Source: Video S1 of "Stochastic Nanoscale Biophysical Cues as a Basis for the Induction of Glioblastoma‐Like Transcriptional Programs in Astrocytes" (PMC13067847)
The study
The authors culture primary human fetal cortical astrocytes on glass coated with silica nanoparticles, which gives a random surface roughness set by particle size (Rq, about 12 to 32 nm; uncoated smooth glass is about 3.5 nm). They ask how this physical cue affects the cells' behaviour and state.

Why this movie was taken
It belongs to a test of astrocyte plating density. The text cites it for the highest density, 500,000 cells per square cm, apparently on the Rq 12 nm surface; the file's own caption does not state density or substrate, so these come from the text. The view is a single greyscale transmitted-light field with no visible fluorescent marker; cells appear as bright and dark relief. A printed clock runs from 0 h to 24 h; the frame interval is not stated. Scale bar 200 µm. No control surface is shown alongside.

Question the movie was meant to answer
How do the arrangement and distribution of astrocytes plated at very high density on this surface change, if at all, over the first day?

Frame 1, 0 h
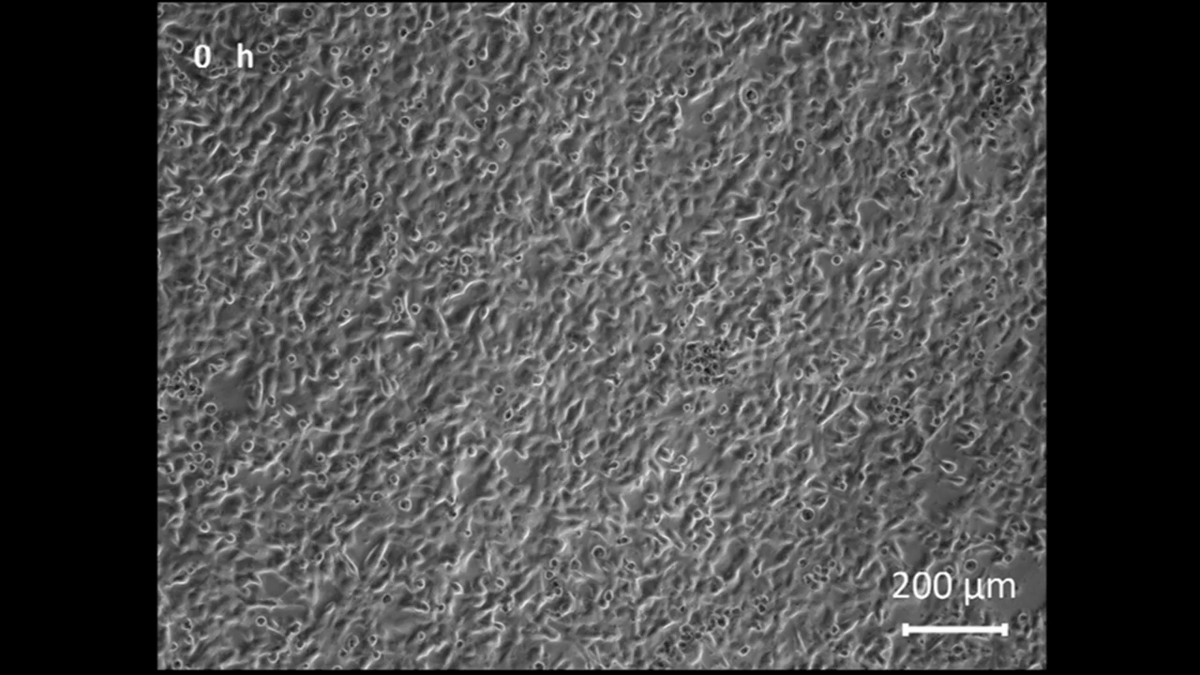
Primary human fetal astrocytes, plated here at very high density, are about to show whether a crowded layer stays evenly spread on a nanorough surface. Astrocytes grip a substrate through integrin adhesions linked to actin, while N-cadherin junctions and actomyosin tension couple them to their neighbours. The layer's arrangement depends on the balance between this grip and the pull between cells. Particle-scale roughness could shift that balance by changing how integrins cluster, though nothing in this unlabelled view reports adhesion or force directly.

At clock 0 the cells form a nearly continuous, fairly even carpet, with only small cell-free patches, mostly toward the edges of the field. At the cited density each cell has roughly 200 µm², far less than a well-spread astrocyte usually occupies, so neighbours are in contact almost everywhere. Many cells are already short and elongated, with no shared long-range alignment, which suggests they attached before the clock started. Scattered round cells, some in small clusters, are probably unspread, loosely attached or dying; contrast alone cannot separate these. No large aggregates or cables are present, so this is the baseline for judging any later regrouping. Without a smooth-glass control, a change could not be assigned to roughness rather than crowding.

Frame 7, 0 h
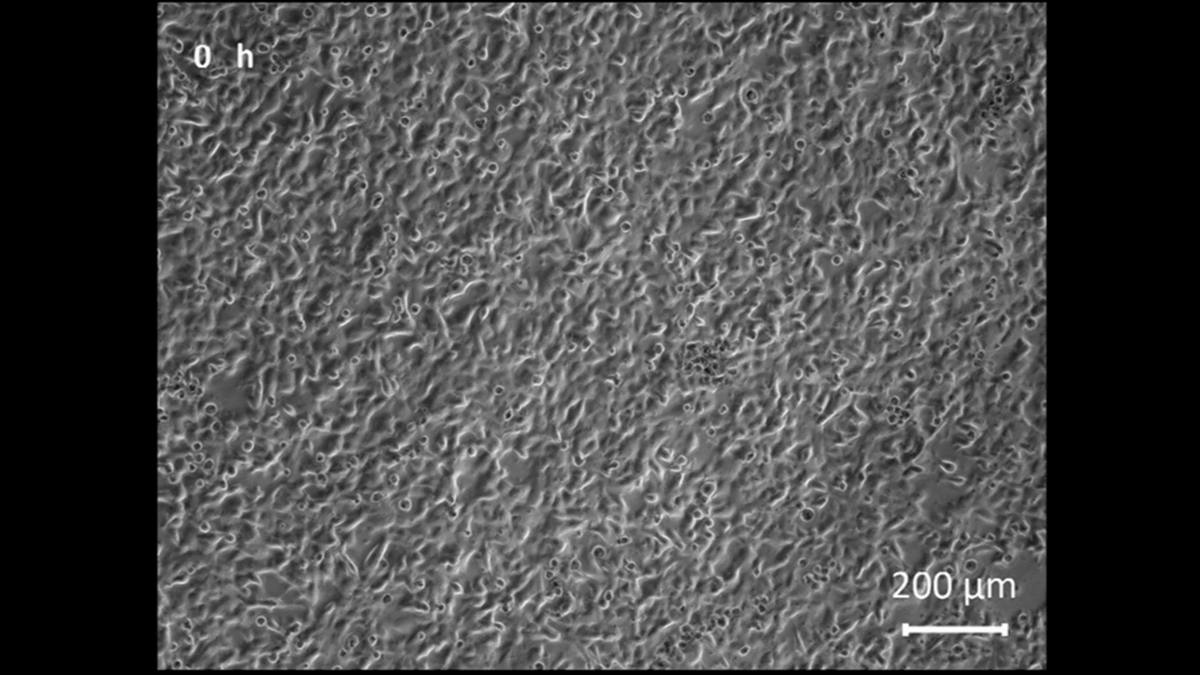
The astrocyte layer has not visibly changed: the clock still reads 0 h, and the same elongated cells, round-cell clusters and small cell-free patches keep their shapes and places. Even the loosely attached-looking round cells, which should be the first to drift, have not moved. This is most likely the same time point held on screen, so the stillness is not evidence that the cells are firmly anchored or that adhesion and contractile pull are balanced. The even, crowded carpet remains the baseline, and whether neighbours stay spread or draw together can only be judged once the clock advances.

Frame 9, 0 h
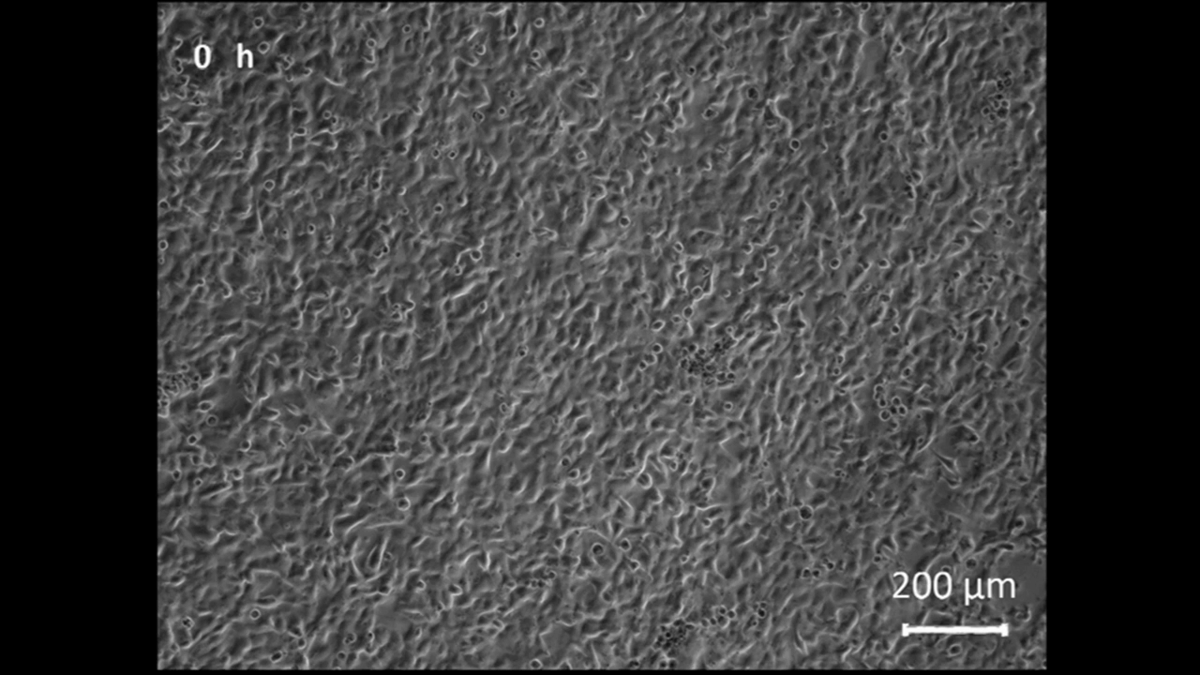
The astrocytes are spreading and shuffling within the layer, closing it up rather than drawing it into aggregates. Individual cell outlines have been replaced almost everywhere, and several small cell-free patches, notably along the right side, are now partly covered, roughly halving the smooth area. Fewer isolated round cells remain, so some have probably attached and flattened, though others may have detached or drifted away. The field is dimmer, but relative contrast and edge sharpness are unchanged, so there is no separate sign of cells thinning.

Underneath, actin-driven protrusions probably push cells into free space while integrin adhesions turn over, letting neighbours exchange positions. The round-cell clusters stay nearly in place as the cells around them rearrange, so this is local movement, not a sheet-wide pull, and contractility has not visibly overcome substrate grip. The printed hour is rounded; successive views are about 20 minutes apart, so this reshuffling is fast for such a crowded layer.

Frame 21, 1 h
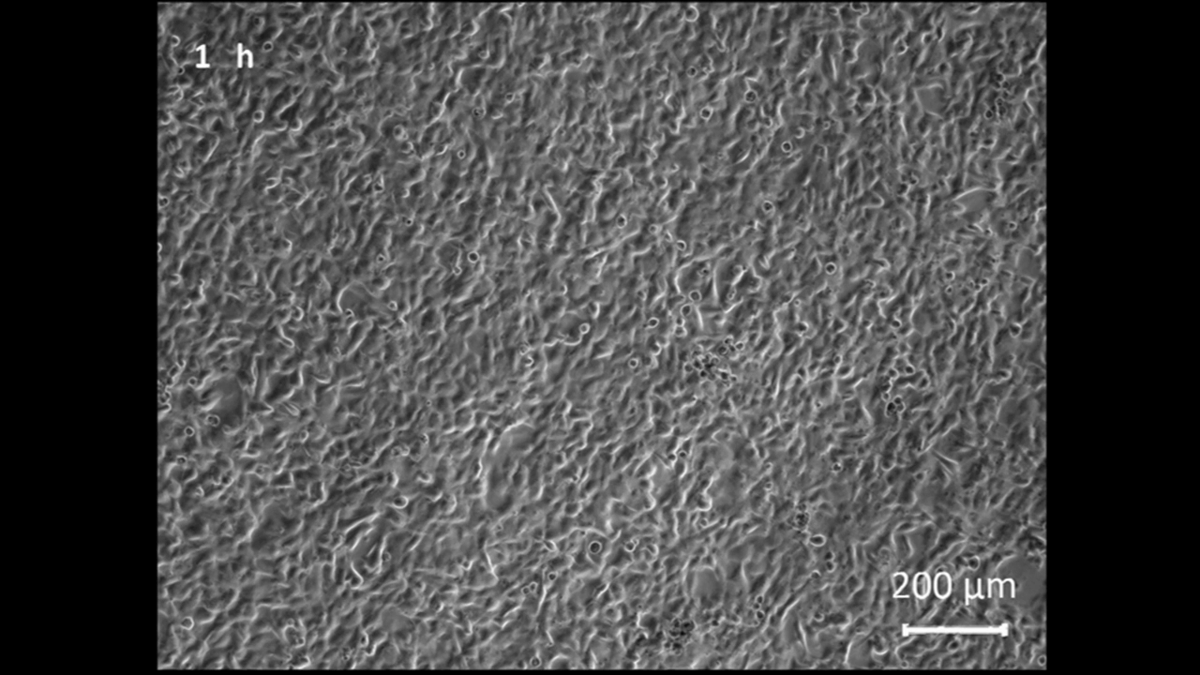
The astrocyte layer keeps remodelling locally: small smooth areas open among the crowded cells in new places, while the layer as a whole has not opened up. Several are rounded and partly rimmed by bright, curved cell edges, most clearly below and left of the central round-cell cluster, with others toward the lower middle and upper right. They could be bare substrate exposed as neighbours pull together, or single very flat, widely spread cells; relief contrast cannot tell these apart. If they are gaps, junction-coupled actomyosin tension is probably overcoming integrin grip at those spots, but refilling elsewhere outweighs it, because the total smooth area is slightly smaller than one step earlier.

Most individual outlines have been replaced again, so the cells remain motile even at this density. Fewer lone round cells remain, and the central cluster has loosened but stayed in place, which fits continued attachment or loss of loose cells. No cables, aggregates or sheet-wide drift appear, so the carpet is still essentially continuous. The change arrives in a single step, so its order within the interval cannot be read.

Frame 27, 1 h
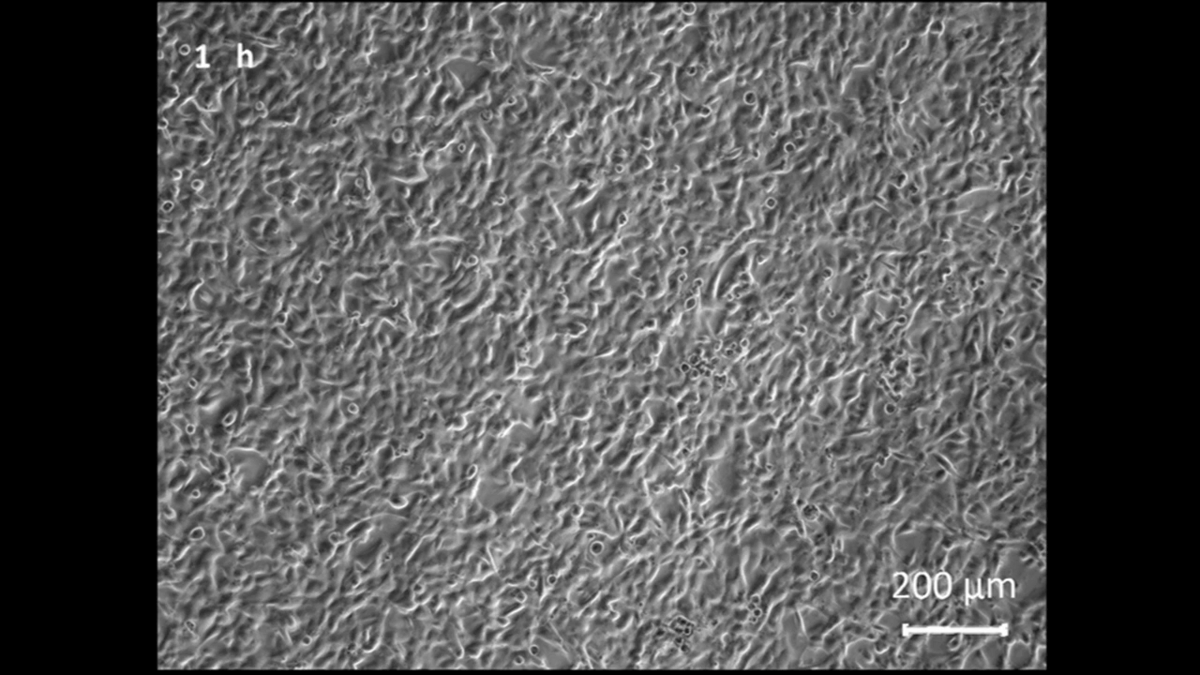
The astrocyte layer is turning over its smooth areas rather than steadily opening up. New ones appear near the top left of centre and at the lower left, while the one at the lower middle and a small one left of centre have filled with textured cells. Others persist, including those at the right edge. The area below and left of the central round-cell cluster has become more compact and angular. This coming and going probably means protruding cells refill openings about as fast as local actomyosin pulling makes them, though flat cells changing shape could look similar.

Most cell outlines have again been replaced, and a few cells above the central cluster now lie side by side in a curved bundle, perhaps early local alignment. The round-cell clusters loosen but barely shift, so no sheet-wide flow is evident. A few round cells are visible again along the left side, a local rebound, while across the whole field round cells remain no more numerous than before. The carpet remains continuous, without aggregates, and contractile pull has not clearly won over substrate grip.

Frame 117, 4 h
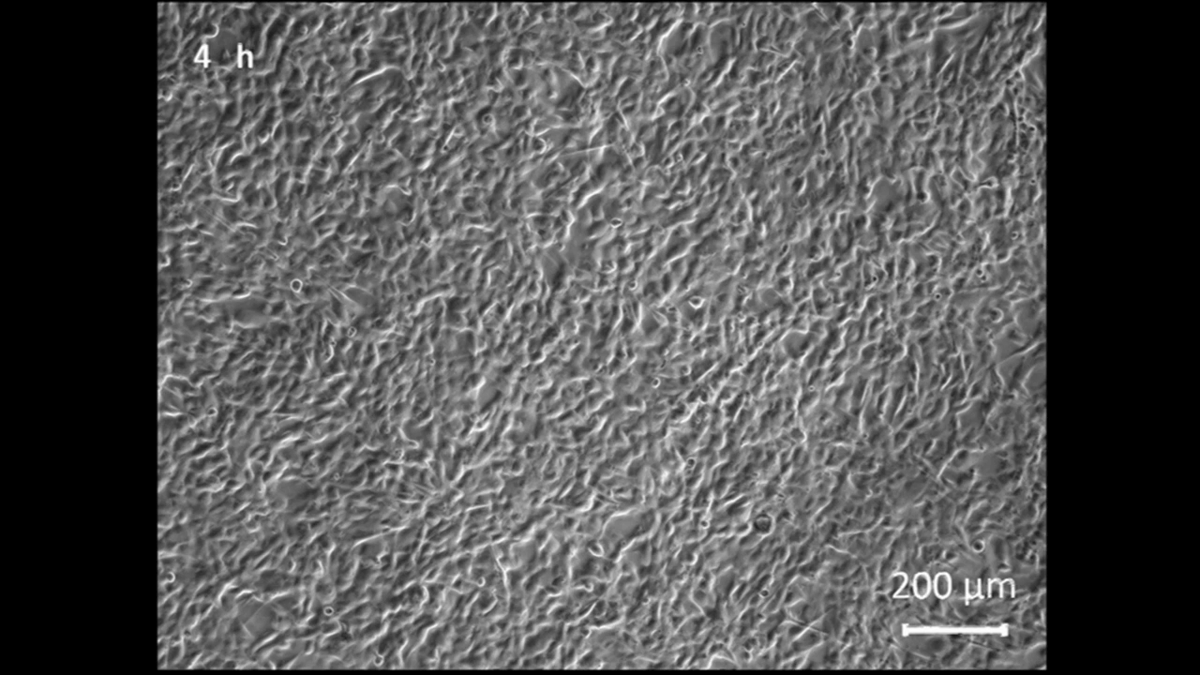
The astrocytes are settling into a more uniform sheet, still without gathering into aggregates. Round cells become much scarcer: the central cluster shrinks in place through the 2 h period and is essentially gone by 4 h, and most lone round cells along the left side are missing too, so the rebound there did not last. Across the field they fall to roughly a quarter of their number at 1 h, most of it before 2 h. Spreading into the layer, detachment or death followed by clearance by neighbours could each explain it, and this view cannot separate them.

Smooth areas still come and go. Around 3 h, one opens just above the field's centre among angular, stretched-looking cells, then largely fills by 4 h, while others remain toward the right edge. This supports local pulling balanced by protrusive refilling. Two larger round bodies below centre each hold nearly the same position for an hour or more, arguing against sheet-wide contraction. Short diagonal runs of cells at the centre and lower left may be local alignment, though directional relief contrast exaggerates such order.

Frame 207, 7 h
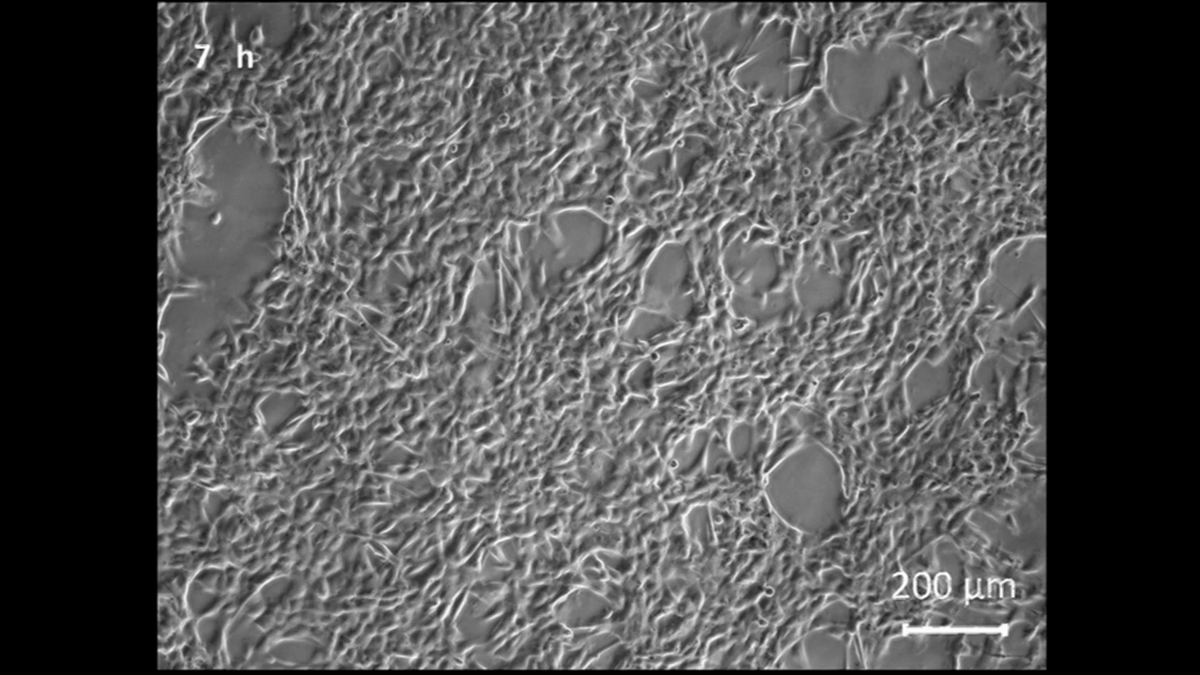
The astrocyte layer is now tearing open, as tension between cells probably overcomes substrate grip and local refilling. Small gaps become frequent around 5 h. One near the centre closes again by 6 h, but most others then enlarge, so the smooth area rises from about 1% of the field or less at 5 h to roughly 5-7% by 7 h. On the left, separate gaps divided by bridges of stretched cells merge as the bridges disappear, leaving an opening roughly 500 µm long. Below and right of centre, a round gap about 165 by 210 µm opens within the last 20 minutes where crowded cells had been. Its rim must have retreated by some 80-100 µm, far faster than cultured astrocytes migrate (about 13 µm per hour in a scratch wound, PMC5837971), which favours elastic recoil of a tense sheet over crawling.

Openings this large and featureless are most likely bare substrate, not the very flat cells I considered earlier, and the "more uniform sheet" at 4 h proved temporary. Taut, arched rims and spanning strands suggest actomyosin tension carried through cell junctions, as in the dewetting of other cell sheets. Cells right of the large gap look crowded and lie along its edge, and few round cells appear, which favours retraction over mass detachment or death. The remaining cells still form a connected network, without compact aggregates.

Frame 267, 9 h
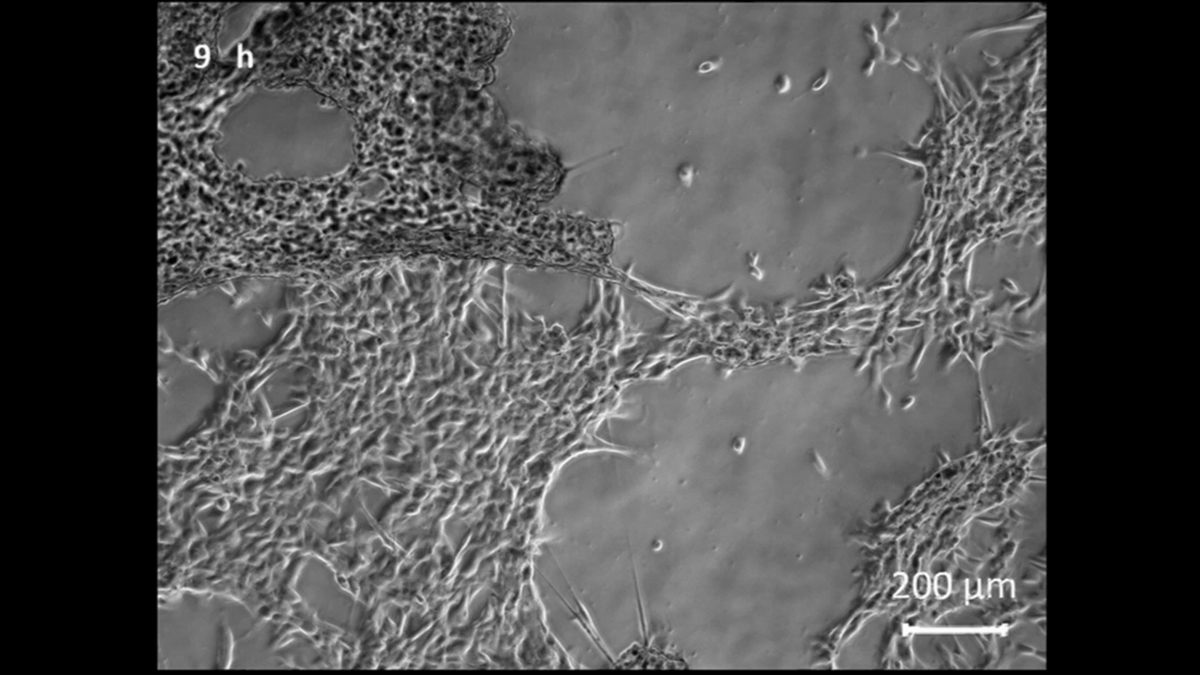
The astrocyte layer is failing as a connected sheet, with cell-cell cohesion now outlasting grip on the substrate. From 7 to 8.7 h the gaps grow and merge, fastest toward the upper right and the lower right, and short stretches of rim turn dark and compact as cells draw together. Bare areas roughly 600-800 µm across result, and the bare share of the field rises from about a tenth at 8 h to nearly a third at 9 h.

In the last 20 minutes the upper-left layer gives way. Its cells now form a thick, granular slab with a frayed edge, most likely peeled off, rounded up and recoiling. The edge moved about 270-370 µm in that time, tens of times faster than an astrocyte wound front advances (about 13 µm per hour, PMC5837971), so stored actomyosin tension probably drove it, perhaps helped by fluid motion. Just below, a taut strand inside the central gap keeps its place, showing that the lower-left layer stayed anchored.

Only a few single cells remain on the bare areas, so junctions mostly held. A cord of aligned cells bridges the two large openings, and thin fibres trail from the rims. Reduced adhesion from dying cells remains possible.

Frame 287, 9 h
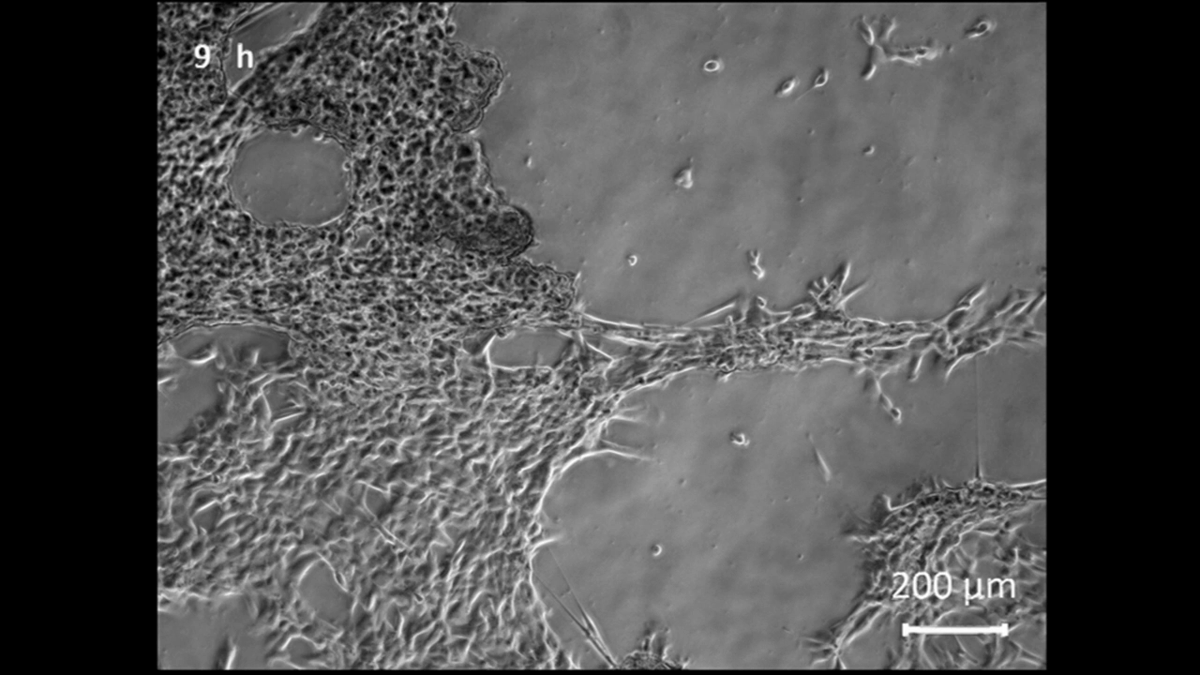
The upper astrocyte layer keeps detaching and drawing together, while the lower-left layer still holds its grip. In a single step under the same 9 h label, the sheet that bordered the upper opening on the right is lost from view, leaving bare substrate over 1 mm wide. It probably retracted beyond the field or partly into the connecting cord, which is now straighter and thinner, with cells lying along it as expected under axial tension.

The upper-left slab shifts roughly 80 µm toward the anchored layer and its sharp, taut lower border disappears, suggesting that it relaxed onto or over the cells there. Its internal hole moves with it, becomes rounder (length to width about 1.6 falling to 1.2) and shrinks slightly, consistent with a cohesive sheet whose directional stretch has eased. Several single cells on the bare area keep their places, which argues against strong flow sweeping everything away and favours tension release. To the lower right, the retracting patch leaves only a fine thread toward the cord.

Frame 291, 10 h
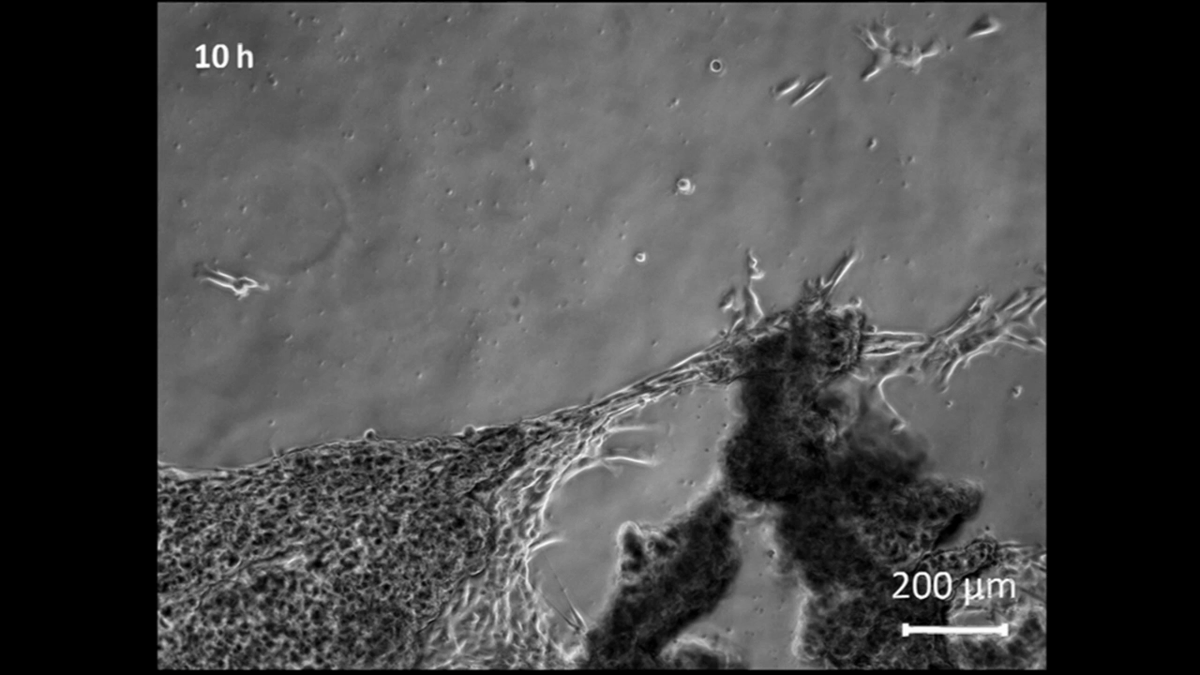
The astrocyte sheet has now collapsed into thick multicellular masses, the first clear aggregates here. In one step of about 20 minutes, the upper-left slab leaves bare substrate and a granular layer covers the lower-left cells up to a taut border running into the cord. Its texture and diagonal creases suggest that the slab folded over the anchored layer, although those cells may also have rounded up. The lower layer's right rim and fibres hold their places, so some grip survives there.

An opaque, partly out-of-focus mass now spans from the cord to the lower edge and covers part of the lower-right patch. It is probably detached sheet, balled up by actomyosin tension and held together by junctions, that folded or drifted in from out of view; its source is unresolved.

The few cells left on bare substrate mostly stay put, and two near the top right have elongated. Single astrocytes can therefore still adhere here, which argues against wholesale death and favours collective tension overcoming adhesion.

